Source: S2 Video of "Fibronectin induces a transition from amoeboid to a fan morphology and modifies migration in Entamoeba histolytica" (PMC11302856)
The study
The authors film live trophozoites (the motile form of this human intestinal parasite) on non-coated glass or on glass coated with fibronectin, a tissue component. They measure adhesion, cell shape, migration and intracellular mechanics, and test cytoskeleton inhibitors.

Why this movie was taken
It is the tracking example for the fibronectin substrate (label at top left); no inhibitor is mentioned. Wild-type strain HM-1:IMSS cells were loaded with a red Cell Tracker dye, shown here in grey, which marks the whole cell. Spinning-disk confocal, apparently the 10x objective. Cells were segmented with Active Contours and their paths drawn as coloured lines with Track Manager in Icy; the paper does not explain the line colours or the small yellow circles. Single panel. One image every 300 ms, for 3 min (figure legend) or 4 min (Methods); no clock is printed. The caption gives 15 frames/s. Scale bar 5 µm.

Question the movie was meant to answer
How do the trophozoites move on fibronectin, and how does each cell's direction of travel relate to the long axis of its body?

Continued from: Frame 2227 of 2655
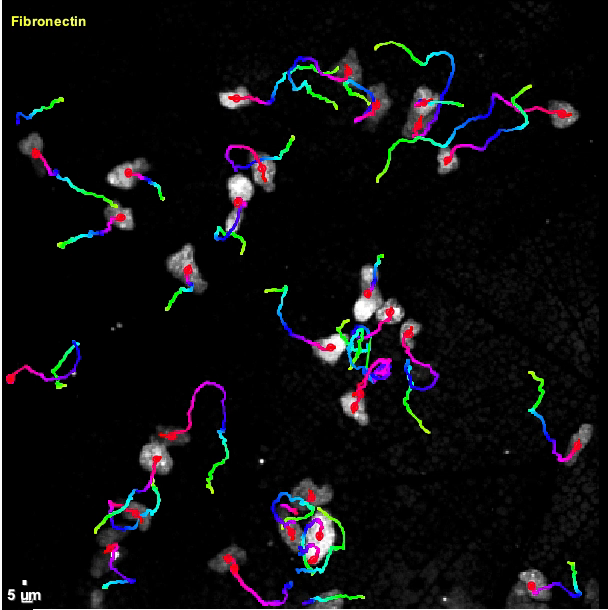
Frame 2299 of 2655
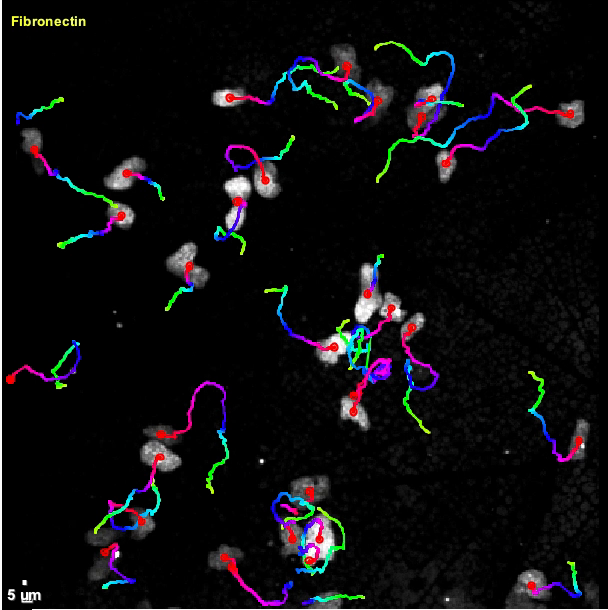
The trophozoites show that cytoplasmic transfer between lobes is reversible. In about 6 s the bright left-of-centre cell refills its thin tail into a second lobe, whose share of the dye signal returns from about a quarter to two fifths, while its upper head shrinks slightly and its centre stays put. The tail was therefore not simply a rear waiting to be drawn in, as I had allowed; either end can probably take up flow when the other contracts. The dumbbell also swells its lower end into a rounded lobe and deepens its waist, so the fuller upper end has not won. The central cell lengthens its lower lobe and its waist softens, again nearly in place.

Others keep one front. The cell above the bright one fills out into an oval as it moves down its leg, the bright upper-middle cell glides lengthwise, and the far-right cell of the upper right group still advances while compact. A brighter cell at the lower left stretches from a rounded body into one lying across its route, with little travel, so elongation again need not follow the path.

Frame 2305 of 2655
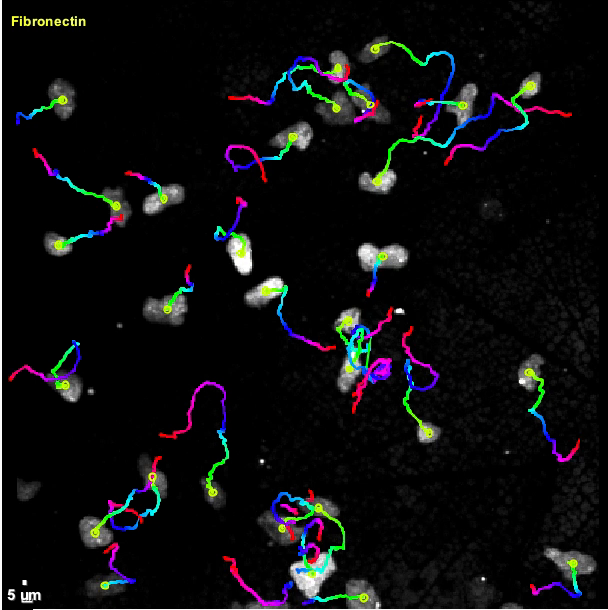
The trophozoites did not make this change: the recording has returned to its opening image. Every cell jumps at once from the end of its path to the beginning, far faster than crawling allows, and the population regains its opening shapes, including the central cell's two lobes lying across its coming route.

Seeing start and finish together separates travel from shape change. The central cell, the dumbbell and the bright left-of-centre cell each gained only about one body length despite constant remodelling, so they crept rather than being fully stalled. The central cell began crosswise and ended with its lobes stacked roughly along its path, still without fast travel. The cell above the bright one covered a path of about three body lengths but looped back, so it too ended about one body length from its start, whereas the central cell's bright neighbour gained about two. Net spread therefore probably depends on how long one front persists, not just on body alignment. Fibronectin adhesion may influence that persistence, but these paths cannot show it.

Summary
*Entamoeba histolytica* trophozoites crawl by repeatedly choosing a front. In other work, actomyosin contraction raises internal pressure from the rear and blebs form at the front (PMC12140418). Here only whole-cell shape is visible, so that mechanism is inferred.

The recording occupies about frames 1–2304: the first image is held for about 46 frames, then nearly 590 images follow, which at 300 ms each is about 3 min (100 frames are about 8 s). By frame 2305 it is back at the opening image, which then stays frozen. The trophozoites begin as compact, rod-like or two-lobed bodies without a common heading. By frame 187 (about 11 s), several stretch along their routes. By frame 757 (0.9 min), some lobes carry bodies forward while others are withdrawn. The central two-lobed cell forms one oval by frame 1285 (1.6 min), but is lobed again by 1411. At frame 1963 (2.5 min), one bottom cell is running lengthwise while the central cell, with its lobes stacked along its path, barely moves. By frames 2227–2299 (2.8–2.9 min), one bright cell shifts cytoplasm between lobes and back. Paths disperse without a shared direction.

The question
Trophozoites on fibronectin move by changing lobes and fronts, and their long axis is biased toward the direction of travel but only loosely tied to it. In 18 cells that could be outlined, over steps of about 5 s, the median angle between axis and displacement was about 26°; 55% of steps were within 30° and 19% were beyond 60°. If axis and travel were unrelated, each share would be about a third. The larger steps were better aligned (median 14°), so fast travel is mostly lengthwise. Part of this may arise because shifting volume between lobes moves the centre along the axis. Cells differ: their medians run from 12° to 69°, and the upper-middle cell often advanced broadside. Alignment does not guarantee travel: the central cell begins crosswise (frame 1), is roughly aligned by 1963 and stays slow, and the dumbbell creeps while lying oblique to its path.

In a companion recording (S3), one cell on uncoated glass kept its axis close to travel (median 9°, none beyond 60°), while one on fibronectin moved less and was less aligned (27°). One cell each, without labelled adhesions, cannot show what fibronectin causes.

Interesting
1. *Reversible transfer between lobes.* In the bright left-of-centre cell, the lower lobe's share of the dye signal falls from about 40% to 26% and returns to 41% (2083–2299), with little displacement. Its two cortical ends may alternate in contraction. I am confident of the shape change, less so of flow, because thickness is unknown. Image myosin II and actin, track cytoplasmic particles in 3D, and inhibit contractility.

2. *Broadside advance.* Some cells travel while elongated across their route (upper-left cell to 757, upper-middle cell 907–1285). Opposed lobes may cancel sideways, or a whole flank may protrude. I am fairly confident of the posture, not the cause. Traction-force and adhesion imaging on fibronectin and glass would separate these.

3. *Turning in place.* Below the central cell, a bent body swings round one spot for roughly three quarters of a turn, then leaves as a rod. The tangled path there exaggerates this: two tracks sit on that one cell, and paths jump where two cells overlapped. In other work, trophozoites on fibronectin micropillars also wandered and rotated locally while pulling on the pillars (PMC12140418). Contacts or adhesion may redirect fronts. My confidence is low. Compare sparse with dense cultures, using mixed dyes to separate touching cells, and image adhesions.

